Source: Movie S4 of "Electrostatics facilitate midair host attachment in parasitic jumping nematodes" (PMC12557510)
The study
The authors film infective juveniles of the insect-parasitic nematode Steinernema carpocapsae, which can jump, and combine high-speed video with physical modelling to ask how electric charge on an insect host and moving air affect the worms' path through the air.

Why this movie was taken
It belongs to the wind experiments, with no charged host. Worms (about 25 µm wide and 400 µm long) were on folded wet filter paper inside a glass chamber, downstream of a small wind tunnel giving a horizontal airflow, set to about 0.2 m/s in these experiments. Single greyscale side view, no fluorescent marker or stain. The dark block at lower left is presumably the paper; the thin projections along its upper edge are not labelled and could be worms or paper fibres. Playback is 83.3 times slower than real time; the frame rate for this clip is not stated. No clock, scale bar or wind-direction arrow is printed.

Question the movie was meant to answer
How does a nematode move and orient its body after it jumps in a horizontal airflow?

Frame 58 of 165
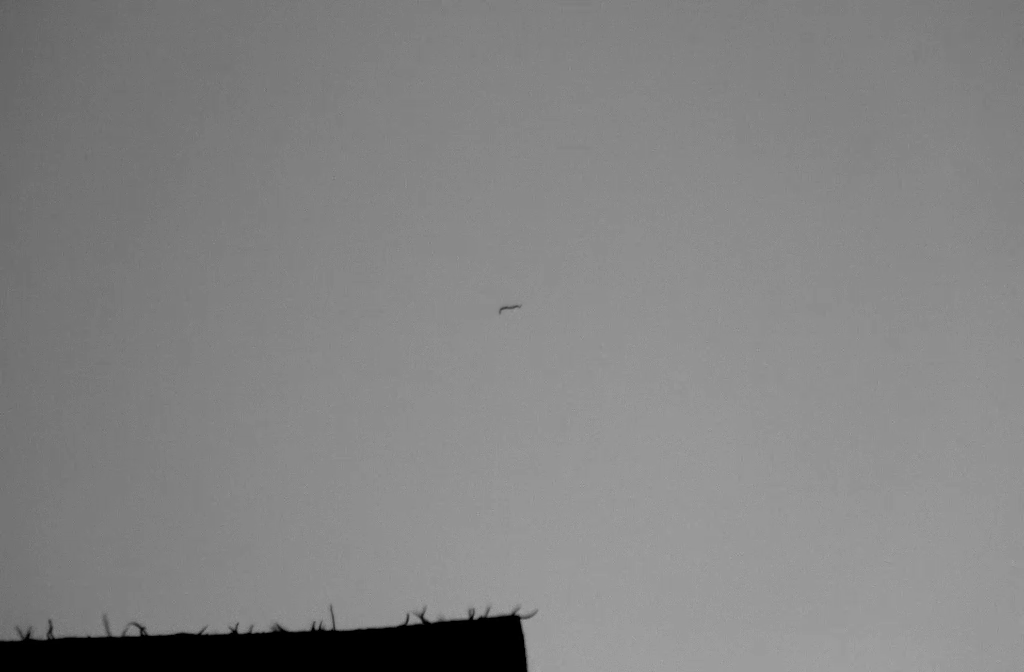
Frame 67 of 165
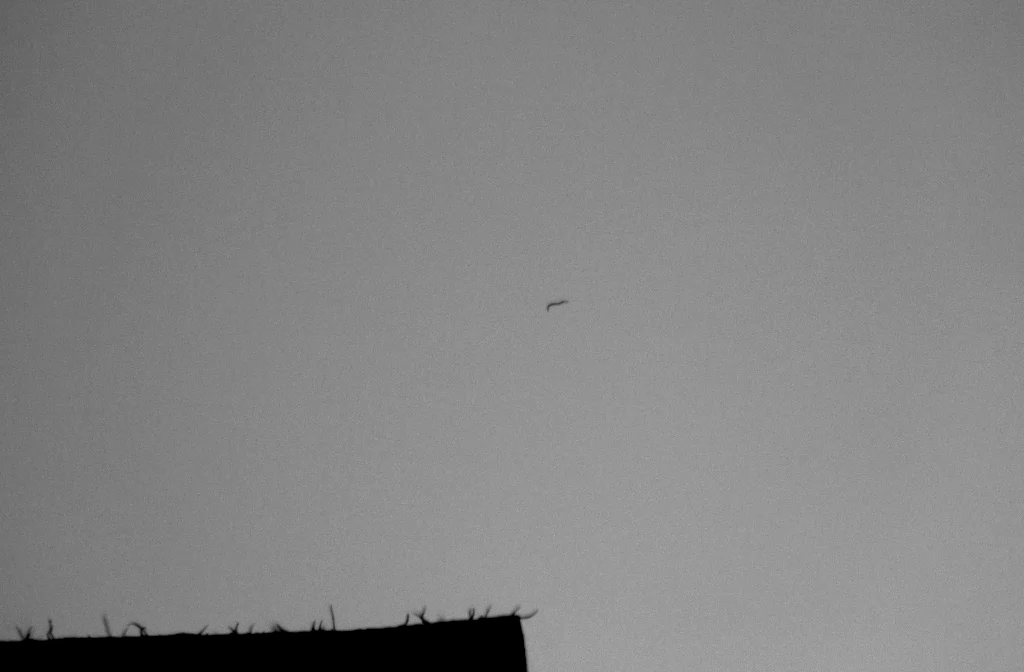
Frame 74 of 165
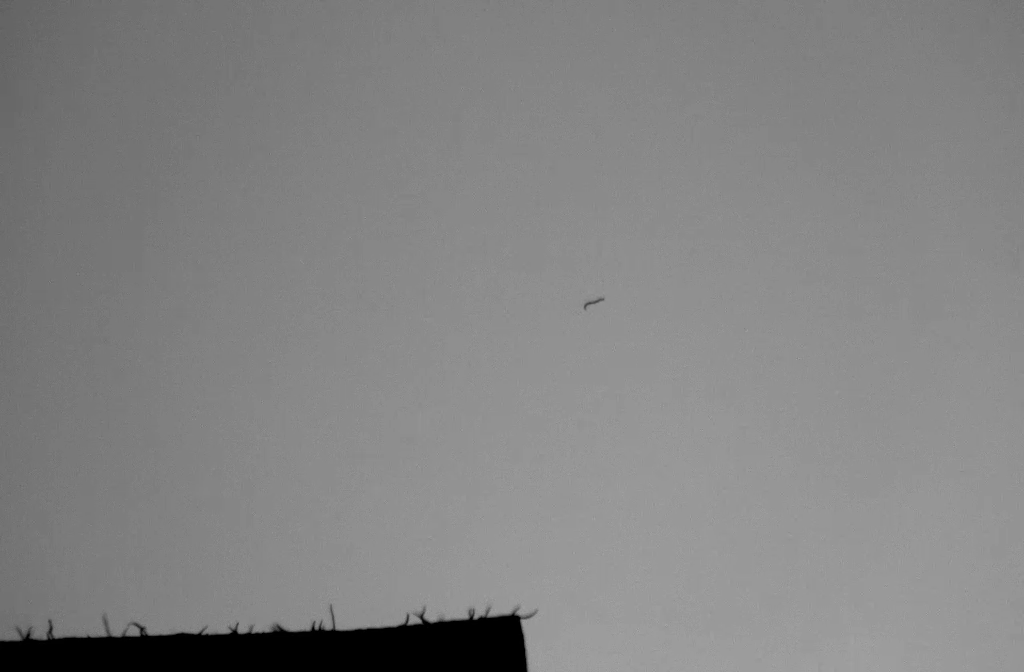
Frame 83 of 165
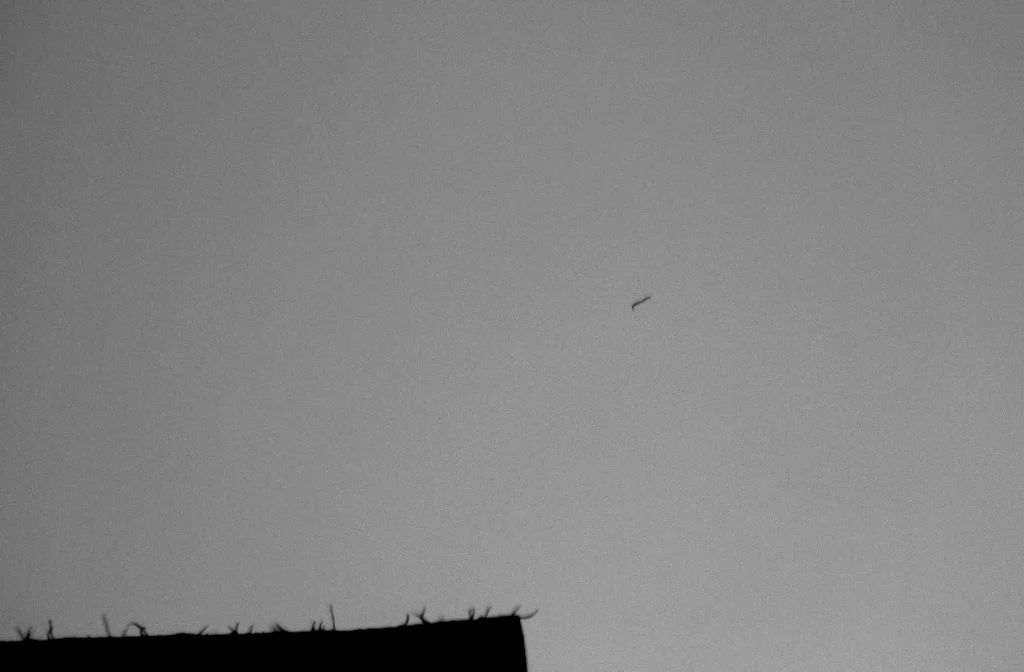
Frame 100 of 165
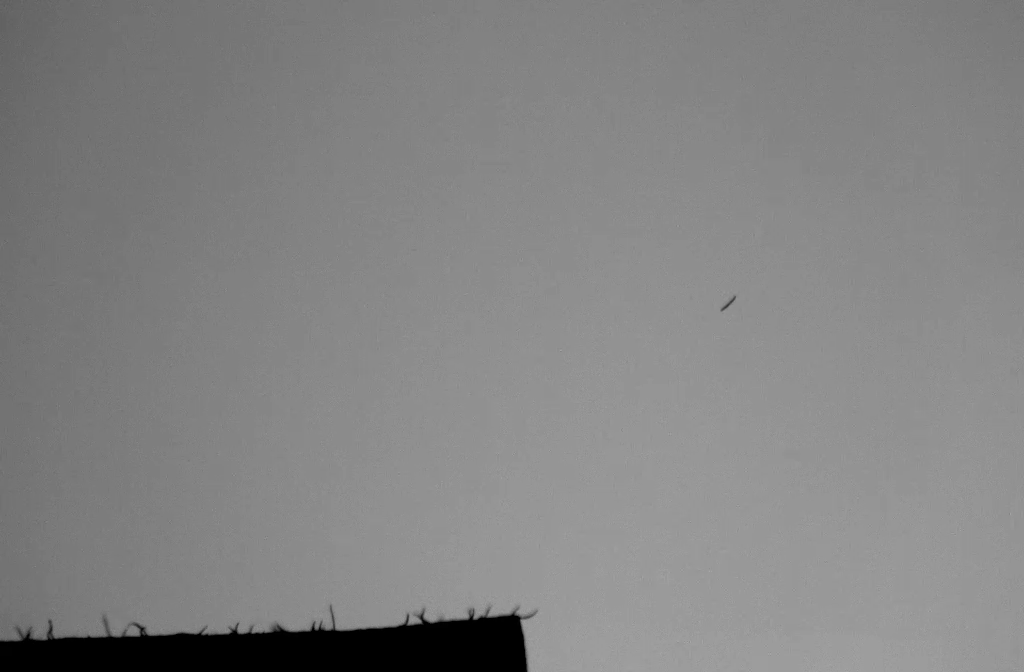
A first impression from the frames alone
The juvenile sinks several times too slowly for its own drag, as if something partly supports its weight. Seen: the climb eases smoothly into a nearly level path. The worm then loses only about one body length of height over roughly the last 55 frames. Internal check (approximate, from contact-sheet positions): the climb falls from about 8 to 1 panel pixels per frame between frames 10 and 43, roughly exponentially, with a time constant near 12 frames. At an assumed 24-30 frames/s playback this implies a still-air settling speed of several cm/s, against about 0.01-0.02 m/s observed. The mismatch therefore appears within this one flight and does not rest only on the still-air clip. Inferred causes: air deflected upward by the paper, a thermal plume from the lamps, or an electrostatic force. The last is worth asking because a worm torn from wet paper could carry charge and a glass chamber can hold charge, even with no charged host. A playback rate near 60 frames/s would also remove much of the mismatch, but it would put the drift near 0.4 m/s, about twice the set wind.

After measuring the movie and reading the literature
Jumping worm sinks too slowly in wind
In the one wind flight available, a leaping worm drifted downwind sinking about a third as fast as a worm in still air, most likely, though this was not tested directly, because the air in the chamber was moving slightly upward as well as sideways.

No direct test of the cause exists: nobody filmed the air, and this is the only wind clip, so everything below rests on one flight and one still-air control.

An infective juvenile that has jumped should soon sink at the speed where drag balances weight. In Movie S4 it does not. Its leap slows from about 23 pixels per frame to zero near frame 79, after which it drifts downwind at about 5 and sinks at under 0.5, losing 0.8 body length in the last 55 frames. The first reader's description holds, except that one exponential does not fit.

The still-air, uncharged worm in Movie S1 is the comparison. The same drag-and-gravity fit returns about 0.7 of normal gravity there, with a sink of 4-5 cm/s, and about 0.18 in the wind clip, with a sink below 2 cm/s. The control is itself short by 30%, so only the roughly fourfold difference is secure.

Horizontal wind cannot reproduce the path, even when drag follows the measured body angle, nor can the paper's boundary-layer flow. Adding about 5-6 cm/s of upward air fits to about a pixel, including when drag is fixed from the still-air clip. The paper edge slopes up downwind, so inclined or deflected wind is plausible. Whether the updraft weakens downstream depends on the drag model, and I do not claim it.

The main danger is the clock. At 60 frames per second playback the paper's model fits with almost no extra updraft. I give this about 10%. It doubles the wind over its set value and pushes the drag radius beyond every point in Fig. 4C. Drag times of 20, 23 and 21-23 frames in S4, S1 and S3 suggest one shared clock. S3's raw vertical pull would favour 60; correcting for the charged ball favours 30, by an approximate hand estimate. S1 gives 37-41, exactly neither. Electric lift would need about 12 kV/m and has no evident source.

The paper plots these shallow paths and warns that folded paper may depart from ideal flow, but does not report the deficit. In Fig. 4B, 3 of 8 model curves rise too early and finish below the data, the residual pattern I get fitting S4 their way. Yet 3 of 8 flights sink steeply, so the effect is not shared by all. What remains is a calibration point: drag radii from some wind flights may be inflated, and 'horizontal' wind may not have been horizontal. It is not new worm biology.

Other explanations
1) Clip exported at 60 frames/s (0.2 ms): about 10%. For: the paper's own model then fits well (0.053 mm rms) with at most 1 cm/s of extra updraft; a 1.9 m/s jump is on record (PMC8329732); still-air gravity gives 37-41 frames/s, not exactly 30. Against: wind 0.42 m/s versus 0.2 set; drag radius 215-241 um, above all Fig. 4C points (maximum about 184). Low-speed drag time in frames is alike in three clips: 20.0 (S4), 22.7 (S1), 21-23 (S3), so they probably share a clock. S3, with exact scale (2.54 mm ball = 203 px), gives about 8 m/s2 for gravity at 0.4 ms and about 33 at 0.2 ms once the upward pull is estimated from the sideways pull (hand estimate assuming a central force); without that correction S3 gives 2.0-2.4 m/s2 at 0.4 ms and 8.1-9.7 at 0.2 ms, which taken raw would favour 60 frames/s. 
2) Electrostatic lift: about 4%. Needs about 12 kV/m at 0.1 pC (hand calculation); no charged host, grounded paper. Untested, not excluded. 
3) Lamp plume: about 5%. It would itself be an updraft; the still-air clip sinks at 4-5 cm/s, but its lamp and chamber may differ. 
4) Body orientation or gliding alone: under 2%; tested with measured body angles and horizontal wind, y misfit 17 px. Orientation does improve the horizontal fit. 
5) Out-of-plane drift: late blur, but this does not slow vertical motion.

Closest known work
Nearest: PMC12557510 (opened, source). Same experiment, shallow tracks plotted, drag-gravity-wind model with weak upwash, caveat on folded paper. Left as new: only the size of the missing sink in 1 flight and its likely absorption into the fitted drag radius. PMC8329732 (opened): S. carpocapsae jump up to 1.9 m/s, body 558 um; the passages found concern takeoff, no wind or settling. PMC5931521 (opened, keyword search found no settling or velocity passage): field wind dispersal of nematodes. PMC6065530 and PMC9353119 (listed only, not opened): electric-field ballooning in spiders; still-air terminal velocity of seeds.

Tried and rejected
Single-exponential descent. Horizontal wind with free drag. Plain Blasius at 0.5 and 0.4 ms. Rotating to the paper's slope: misfit 0.30 to 0.21 mm, not removed. The first anisotropic-drag fits stalled and were rerun successfully, which withdrew my earlier statement that the updraft clearly weakens downstream. Scale 13-19 um/px changes uniform-wind tilt from 18 to 12 degrees but not the conclusion. In a check the 'w' printed for horizontal-wind fits is an unused parameter. Automatic peak-frame line in a check was a coding slip.

